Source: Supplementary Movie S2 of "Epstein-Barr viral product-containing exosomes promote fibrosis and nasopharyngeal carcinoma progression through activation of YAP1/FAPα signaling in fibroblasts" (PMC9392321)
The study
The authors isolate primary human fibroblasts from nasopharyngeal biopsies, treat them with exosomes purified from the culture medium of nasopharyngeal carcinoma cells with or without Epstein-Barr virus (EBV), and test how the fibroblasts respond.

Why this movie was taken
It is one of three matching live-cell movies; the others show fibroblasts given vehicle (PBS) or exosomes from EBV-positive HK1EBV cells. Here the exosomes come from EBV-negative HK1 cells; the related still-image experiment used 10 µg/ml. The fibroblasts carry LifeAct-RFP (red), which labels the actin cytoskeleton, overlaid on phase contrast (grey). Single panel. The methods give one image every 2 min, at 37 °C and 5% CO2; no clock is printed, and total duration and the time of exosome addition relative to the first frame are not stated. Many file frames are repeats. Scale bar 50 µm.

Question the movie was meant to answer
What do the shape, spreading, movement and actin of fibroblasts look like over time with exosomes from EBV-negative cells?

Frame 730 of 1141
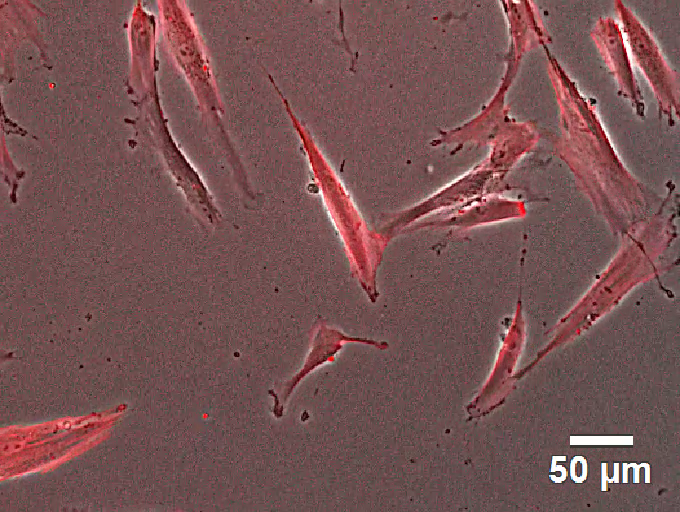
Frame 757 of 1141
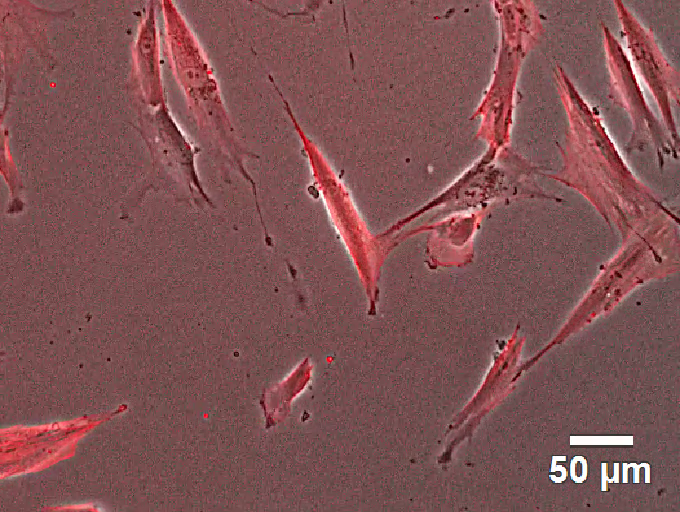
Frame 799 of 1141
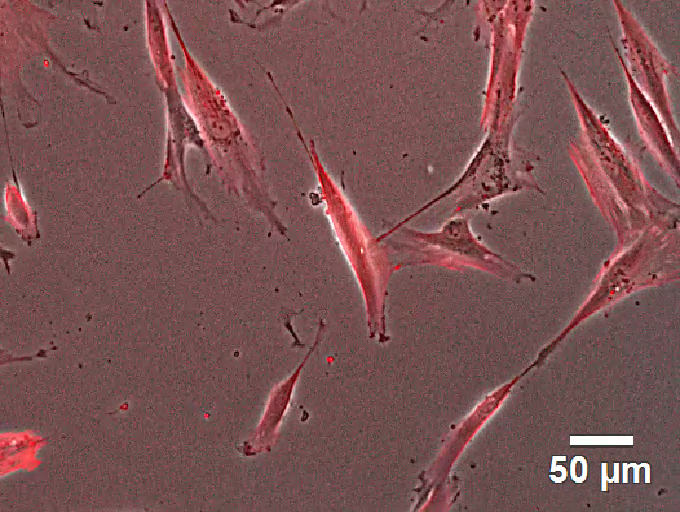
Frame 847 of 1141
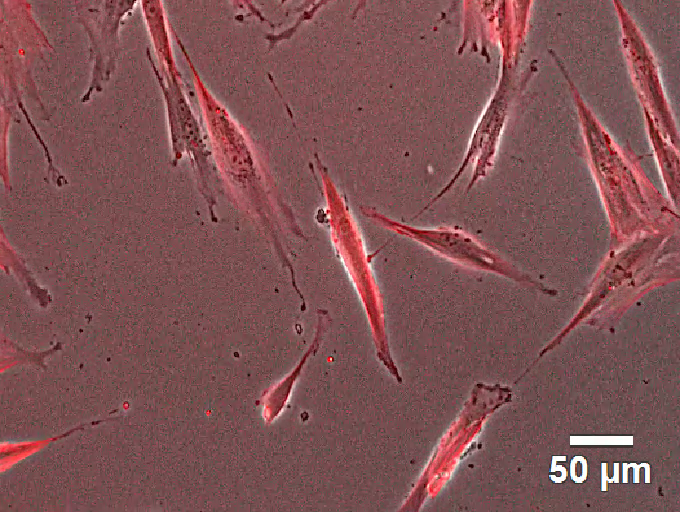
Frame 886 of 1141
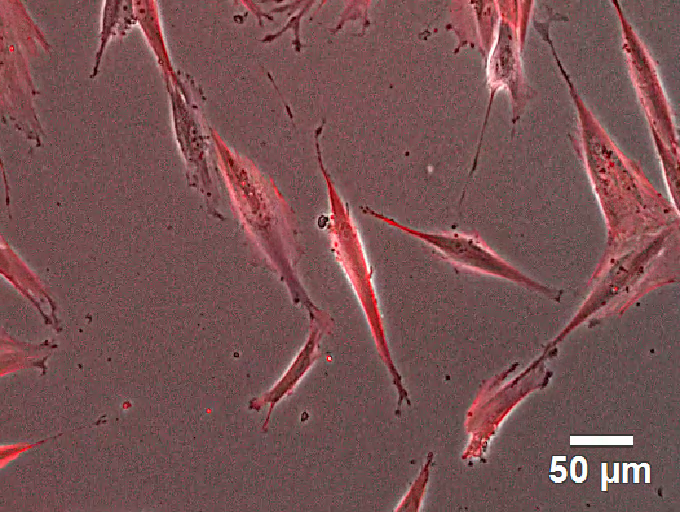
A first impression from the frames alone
An overstretched process pinches off its tip, which keeps changing shape, condenses to a ring and disappears under the returning parent front. Seen: the process thins to a beaded thread and the pale tip separates (745-757). The tip then sends out small fans and forks while nearby fixed specks stay put (about 782-799). It compacts into a dark ring near 815 and is gone once the parent's front covers that place near 865. Established: cytoplasmic fragments without nuclei can stay motile for a time, and cells can engulf debris. Inference: the fibroblast loses a living fragment through failed tip release and then recovers or covers it. Loss followed by apparent recovery by the same cell is unusual and is not mentioned in the background.

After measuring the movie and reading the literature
Shed fibroblast tip moves, then is collected
When a thin fibroblast arm snapped, the lost tip kept putting out small feet before shrivelling into two specks, and in this one case the parent cell's arm grew back and apparently collected both; a detached tip in the control movie without exosomes also moved but was never collected.

A fibroblast that pulls back a long arm may tear it. In the HK1-exosome movie this happens once under close study, at frames 745-757: the arm of a broad cell becomes beaded and its tip, about 100 um2, separates from the stump at phase resolution. The missing tests come first. There is no nuclear, membrane or pH label; LifeAct-RFP is too faint in thin processes to show actin; and a very fine tether is not excluded, since a weak trace remains at 755-765 and a faint line lies 5 px aside at 783-799.

Even so, the tip behaves like a tiny cell. Its two parts rejoin, it forks, throws a pale fan, becomes a crescent and moves about 25 um by 801, while a speck beside it stays within half a pixel. Nothing is detected on the straight line to the stump at 771-781. The first reader's observation holds.

Two details change. By 811-813 there are two remnants: a round bead, and a bar that hollows into the ring. And the ring is probably not just covered. The arm regrows along nearly the same line, meets the bead by 827-829 and carries it as its tip until 855. It touches the ring at 863-865; dark material remains on a spike, is drawn rearward and is a ball inside the arm's outline at 885, then is lost. No ring is uncovered to 1061.

My reading is a shed, active cytoplasmic piece that runs down and is collected by its parent. Recognition of self is not needed: a fixed speck beside the path is gathered too, at 871-877. Surface riding, engulfment and fusion cannot be told apart here; fusion is least likely.

Exosomes are not needed for the movement. In the PBS movie a triangular tip, possibly tethered until about 235, then moves another 45 px by 280, shrinks and turns refractile. It was not recovered and a granule persists to 1201. A second PBS piece forks and fans; similar fans in the HK1EBV movie have uncertain continuity. Recovery is thus clear in one event only.

The source paper discusses these movies only for stress fibres and cell size; an untreated supplementary image has similar bits, unremarked. Moving fragments without a cell body are known from drug-treated keratocytes, and uptake of vesicles left by migrating cells is known. Eight searches did not find the full sequence of spontaneous loss, movement, rundown and collection by the parent. That sequence, seen once, is what is left as new.

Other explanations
1) Still tethered, the parent moving its own tip (0.18): FOR, residual gap trace at 755-765, faint line 5 px aside at 783-799, return along the same path, PBS trace at 211-235; AGAINST, forks in several directions, rejoining and division, movement away from the stump, nothing on the line at 771-781. 2) Passive drift or elastic recoil (0.03): AGAINST, specks fixed, new fans, overlap 0.37 against 0.87. 3) Fans belong to the small neighbour (0.1 for 803-809, when the fan touches its process at 807; very low for 757-800, when it is separate). 4) Ring covered or flattened out of phase contrast (0.25): FOR, single plane, dark ball lost by 889; AGAINST, rearward movement at 877-885, no ring later. 5) Ring taken by the neighbour or washed off (0.08): AGAINST, contact with the broad cell's tip at 863-867, though the neighbour lies close by. 6) Exosome effect (0.03 as a requirement): AGAINST, active tips in PBS. 7) Compression, focus or splice artefact (0.02): AGAINST, gradual change over more than 50 sampled frames, steady specks.

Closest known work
PMC5206284 (opened by passages), nearest: staurosporine-made keratocyte lamellipodial fragments without a cell body crawl or stay still, citing Verkhovsky et al. 1999. Same: a piece without a cell body moves by itself. Differs: fish cells, drug-made, modelling paper, no spontaneous loss, shrivelling or return described in the passages read. PMC11473597 (opened by passages): migrasomes form at tips or branch points of retraction fibres, about 2 um, and rupture or are engulfed by other cells including L929 fibroblasts. Same: material left by migrating cells is taken up. Differs: vesicles, not a moving piece of about 100 um2; uptake described by other cells. Abstract only: PMC6695441, non-professional phagocytosis in 21 normal cell lines; PMC4552846, needle-cut Dictyostelium and leukocyte fragments bleb. PMC350346 tried as Albrecht-Buehler's 1980 fragments paper from memory, not available; that and Chen 1981 on fibroblast tail rupture are leads only, and could reduce the novelty further. Left as new: the sequence of spontaneous loss, movement, rundown and collection by the parent, in one event.

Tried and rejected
Small neighbouring cell as a larger shed fragment: suspected because it appears free at 495-499 at another cell's tail; not supported, as it is already a distinct body beside that cell at 455-491 and is plausibly a daughter of the earlier division (lineage not tracked). Automated linking of isolated dark objects gave 495, 251 and 384 tracks mixing process tips and fragments, so it was not used to compare treatments. Red-channel actin test uninformative: its cellular control read near zero in S2, and the PBS fragment scattered from -1.6 to +0.9. Fixed-debris shape control at (236,369) failed to segment; ring overlap 0.49 unreliable. PBS tether test unclear: the pre-detachment positive control missed the visible thread, while 211-235 gave z -5.6. Frame repeats unresolved, as the decoder keeps every second frame.

